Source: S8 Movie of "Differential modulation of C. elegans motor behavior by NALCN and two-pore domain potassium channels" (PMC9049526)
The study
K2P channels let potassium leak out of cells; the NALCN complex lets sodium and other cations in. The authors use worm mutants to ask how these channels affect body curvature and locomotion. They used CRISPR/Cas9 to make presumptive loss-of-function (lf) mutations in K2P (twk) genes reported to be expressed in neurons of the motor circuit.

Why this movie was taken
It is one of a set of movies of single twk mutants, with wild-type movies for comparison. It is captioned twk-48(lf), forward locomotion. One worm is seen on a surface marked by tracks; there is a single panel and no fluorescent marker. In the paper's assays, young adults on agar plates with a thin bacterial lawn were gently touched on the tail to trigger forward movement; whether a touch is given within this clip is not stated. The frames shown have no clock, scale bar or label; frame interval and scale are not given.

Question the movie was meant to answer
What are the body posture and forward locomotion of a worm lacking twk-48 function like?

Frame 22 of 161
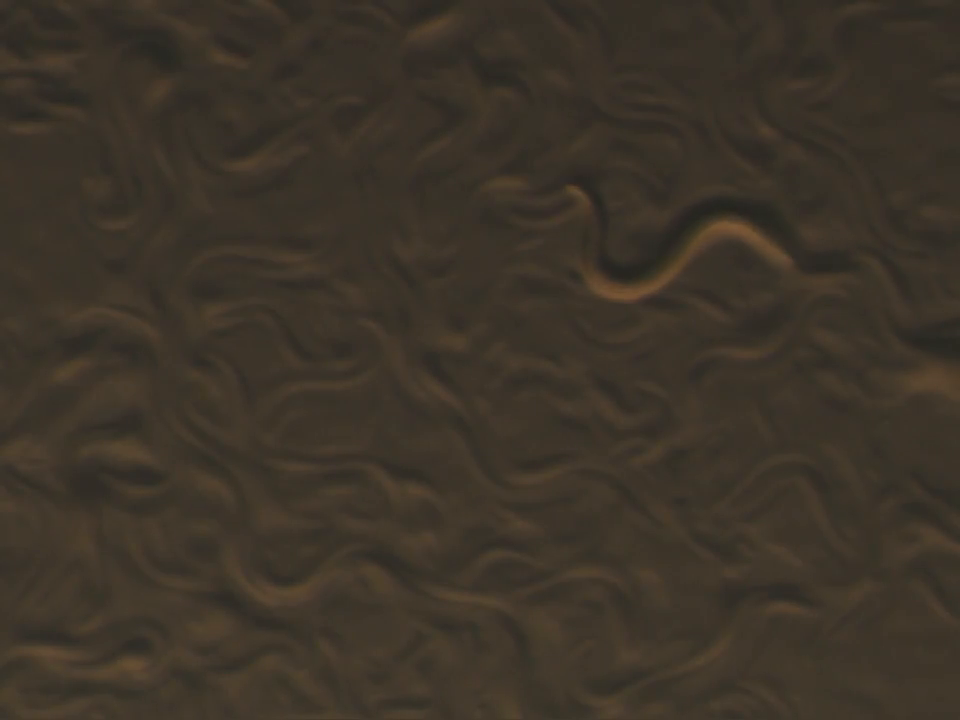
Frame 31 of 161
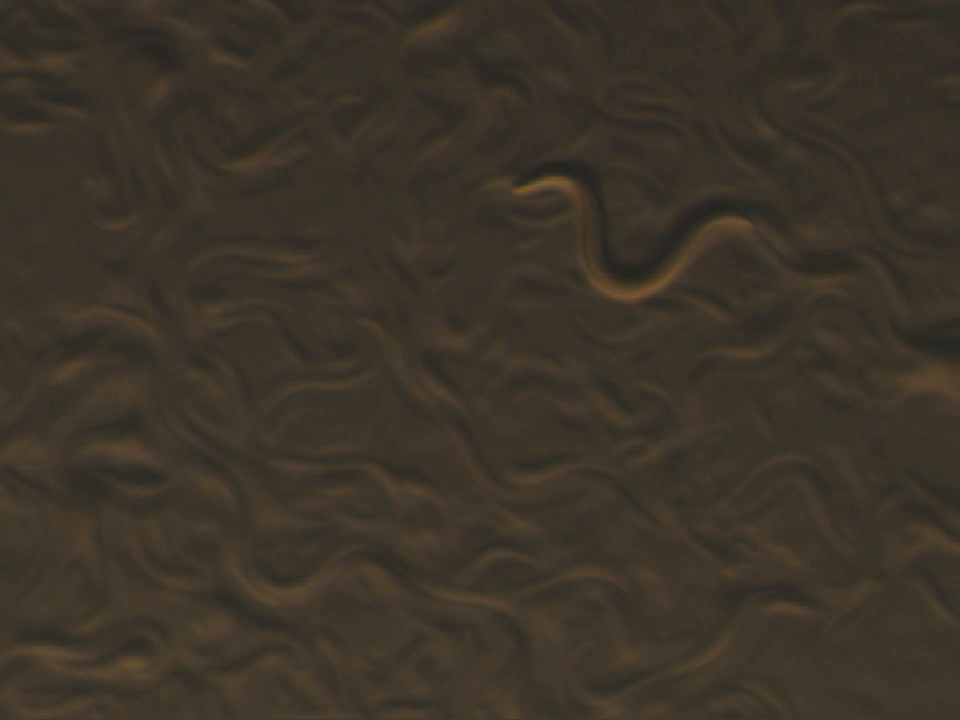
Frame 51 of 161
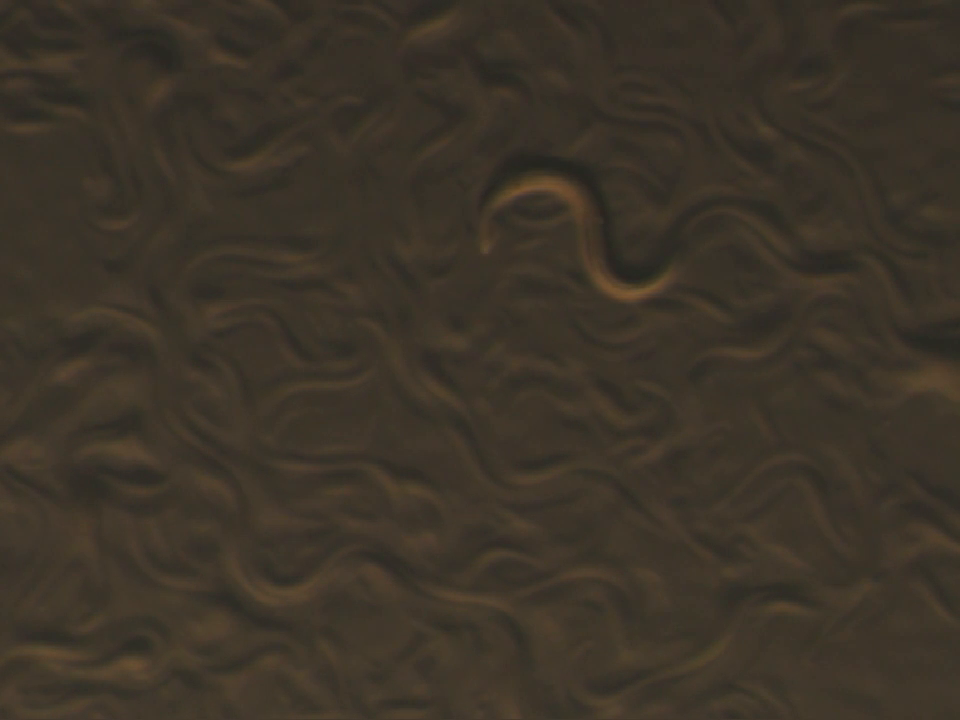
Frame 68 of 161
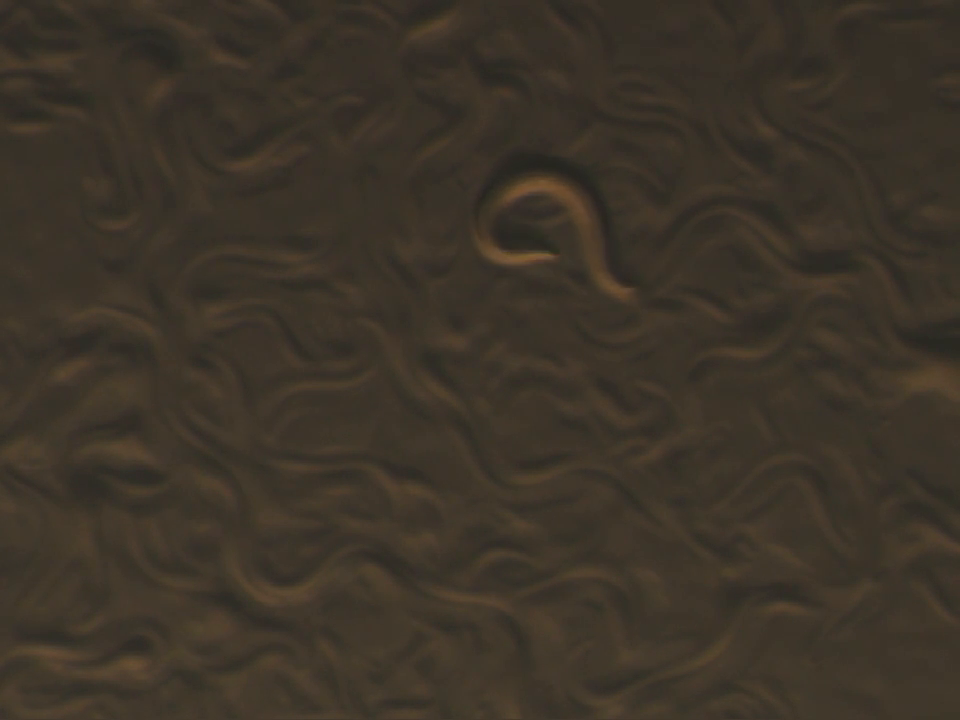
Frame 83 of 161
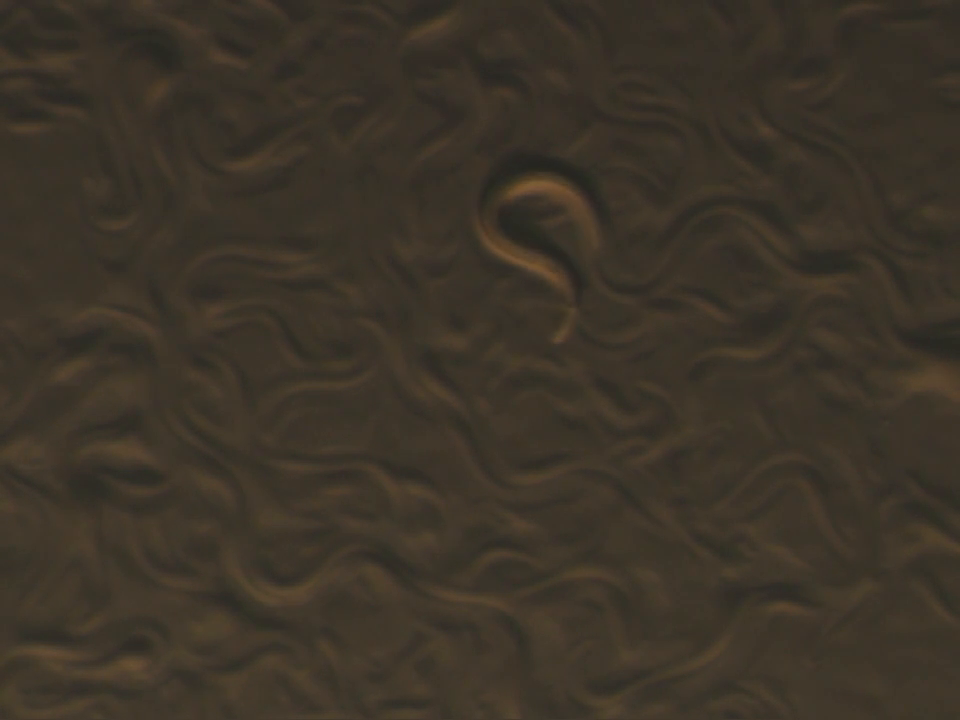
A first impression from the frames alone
Bend depth scales with how long the head stays on one side: timing, more than curvature, may vary. In the notes, a swing of about 54 frames gives a bend of about 270 degrees, one of about 33 frames gives about 190, and later swings of about 20-23 frames give about 70-90. Turn per frame is therefore roughly constant, about 3-6 degrees. The animal slides at a fairly even pace (about 2.1 body lengths over the clip), so a longer swing lays down a longer arc at similar curvature instead of a more sharply contracted one. On this reading the near-loop is a late dorsal/ventral switch and not stronger muscle drive. Losing a potassium leak could then act on the half-centre switch (delayed termination) and not simply on contraction strength. A score based on whole-bend angle would mix these two effects. This is inferred from rough angles in one worm; the link to TWK-48 is a guess.

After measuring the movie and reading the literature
Longer swings make deeper bends in mutant worm
In one crawling worm lacking the potassium channel TWK-48, the two deepest of six bends were mainly longer, because the head stayed on one side for more time, but they were also moderately tighter than most of the others.

The gene link and mechanism could not be tested: there is one twk-48(lf) worm, no rescue, and no wild-type dwell times were measured. What follows describes one clip.

A crawling worm lays its body along the path its head has drawn, so a bend can be deep because it is tight or because it is long. The first reader proposed that this worm's near-loop is long, because the head was slow to switch sides.

I traced the midline in twelve frames and measured six bends. Two of the six were long and deep: the near-loop turned 259±14° over 0.70 of a body length, the next, opposite bend 193±12° over 0.50. Three shallow bends turned 82-103° over 0.30-0.35. Angle follows arc (r=0.98, partly built in); about 69% of its log variation goes with arc, 30% with mean curvature. Dwell times for five bends, interpolated by hand, were about 24, 52, 34.5, 25.5 and 25.5 frames (r=0.92 with angle, permutation p=0.05).

Several results count against pure timing. The three deepest bends are tighter over a fifth of the body (8.9-10.2) than two of the shallow ones (6.0-6.5; the third is 7.9). One bend of five, left out by the reader, lasted no longer than the shallow ones yet turned 135°. Turn per frame varies 1.8-fold. The loop tightens from about 6 to 10 as the head hooks in at frames 58-66.

Comparison clips, one animal per genotype: wild-type arcs were 0.31-0.45 with mean curvature 3.1-4.6; twk-40(lf) had similar arcs with curvature 6.3-8.0; twk-2(lf) was 0.35-0.45 with 4.8-6.7. None of 14 measurements reached 0.5 body lengths. But five of six twk-48 bends also exceed the wild-type curvature range, and arc follows angle in wild type (0.80) and twk-40 (0.85) too, though not in twk-2 (0.05). So the relation is not specific to twk-48.

The paper reports irregular curvature and deep forward turns in twk-48(lf), cites this movie, and calls the curvature hard to quantify. Its index is a single-posture ratio (Fig 1A); I found no dwell or arc measure. The nearest paper, PMC3391229, already describes trails as head-generated curvature waves with jumping amplitude and wavevector; PMC5030097 describes deep turns as a wave plus a curvature pulse. Only the bend-by-bend split in this mutant is new.

I conclude that timing is the larger, not the only, contributor within this clip. That TWK-48 helps end each half-bend is a guess.

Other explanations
1. Ordinary omega-type turn: a head-curvature pulse on top of the body wave (PMC5030097). For: late tightening of C at frames 58-66. Against: the opposite bend D is also long (0.50 BL, 193°), so a one-sided bias alone does not fit; no reversal precedes the turn within the clip. About 0.4; may coexist with the favoured account.
2. Wave parameters jump from segment to segment in worms generally (PMC3391229), so a long-wavelength stretch needs no mutation. For: trails are described this way. Against: none of the 14 measurements from the other three genotypes is as long, but that is one short clip each. About 0.6 as a description.
3. Stronger bending drive. For: B-D tighter than A and F, and 5 of 6 bends above the wild-type mean-curvature range. Against: within this clip arc takes about 69% of the log variation. About 0.15 as the main cause of the within-clip variation.
4. Steering by old grooves or the plate surface. For: a pre-existing groove lies inside the loop. Against: the head crosses other grooves freely. About 0.1.
5. Tracing or timing artefact. Against: C recurs at 245-257° in two independent traces holding nearly all of it (frames 70, 82), D at 182-198° in three (105, 115, 132). About 0.05.
6. Arc-angle correlation is partly built in, because angle is the integral of curvature over arc. True; hence the split into arc and mean curvature.

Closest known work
Nearest: PMC3391229 (passages read). Trails of C. elegans on agar as piecewise sinusoidal curvature generated at the head and passed backwards without slip, with jumps in amplitude, wavevector and phase; covers omega and loop turns. Same: turn shape depends on both curvature amplitude and length. Left as new: only the bend-by-bend split of dwell and curvature in one twk-48(lf) worm.
PMC5030097 (passages read): deep turns = body wave + head-curvature pulse; omega and delta turns have similar kinematics and differ mainly in pulse amplitude. Differs: credits curvature amplitude rather than dwell.
PMC8560089 (passages read): head rhythm as a relaxation oscillator switching at a proprioceptive threshold. Differs: no TWK channels in what was read; a raised threshold should raise both duration and curvature, which fits the mixed result (inference).
PMC4854516 (abstract only): GABAergic RME activity sets head-bend amplitude.
PMC9049526 (source, passages read): deep forward turns in twk-48(lf), not decomposed.

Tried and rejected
Automatic background-subtracted segmentation and skeletons broke up the worm or picked up background ghosts in every movie tried; replaced by hand tracing with jitter errors. Single-point peak curvature was too noisy and replaced by the best 0.2-BL average. The pooled per-trace correlation (n=16, arc 0.91, peak 0.19) was rejected because it counts the same bend several times; note it favours the timing reading more than the per-bend result does. Bend C as two same-side bends with a missed opposite swing: the dip is small (6.5 to 5.9, error about 0.6, frame-70 trace; absent in frame 58) and no opposite head swing is seen at frames 38-68, so not supported. S13 bends were not measured because the worm overlaps itself. Wild-type dwell times were not measured.

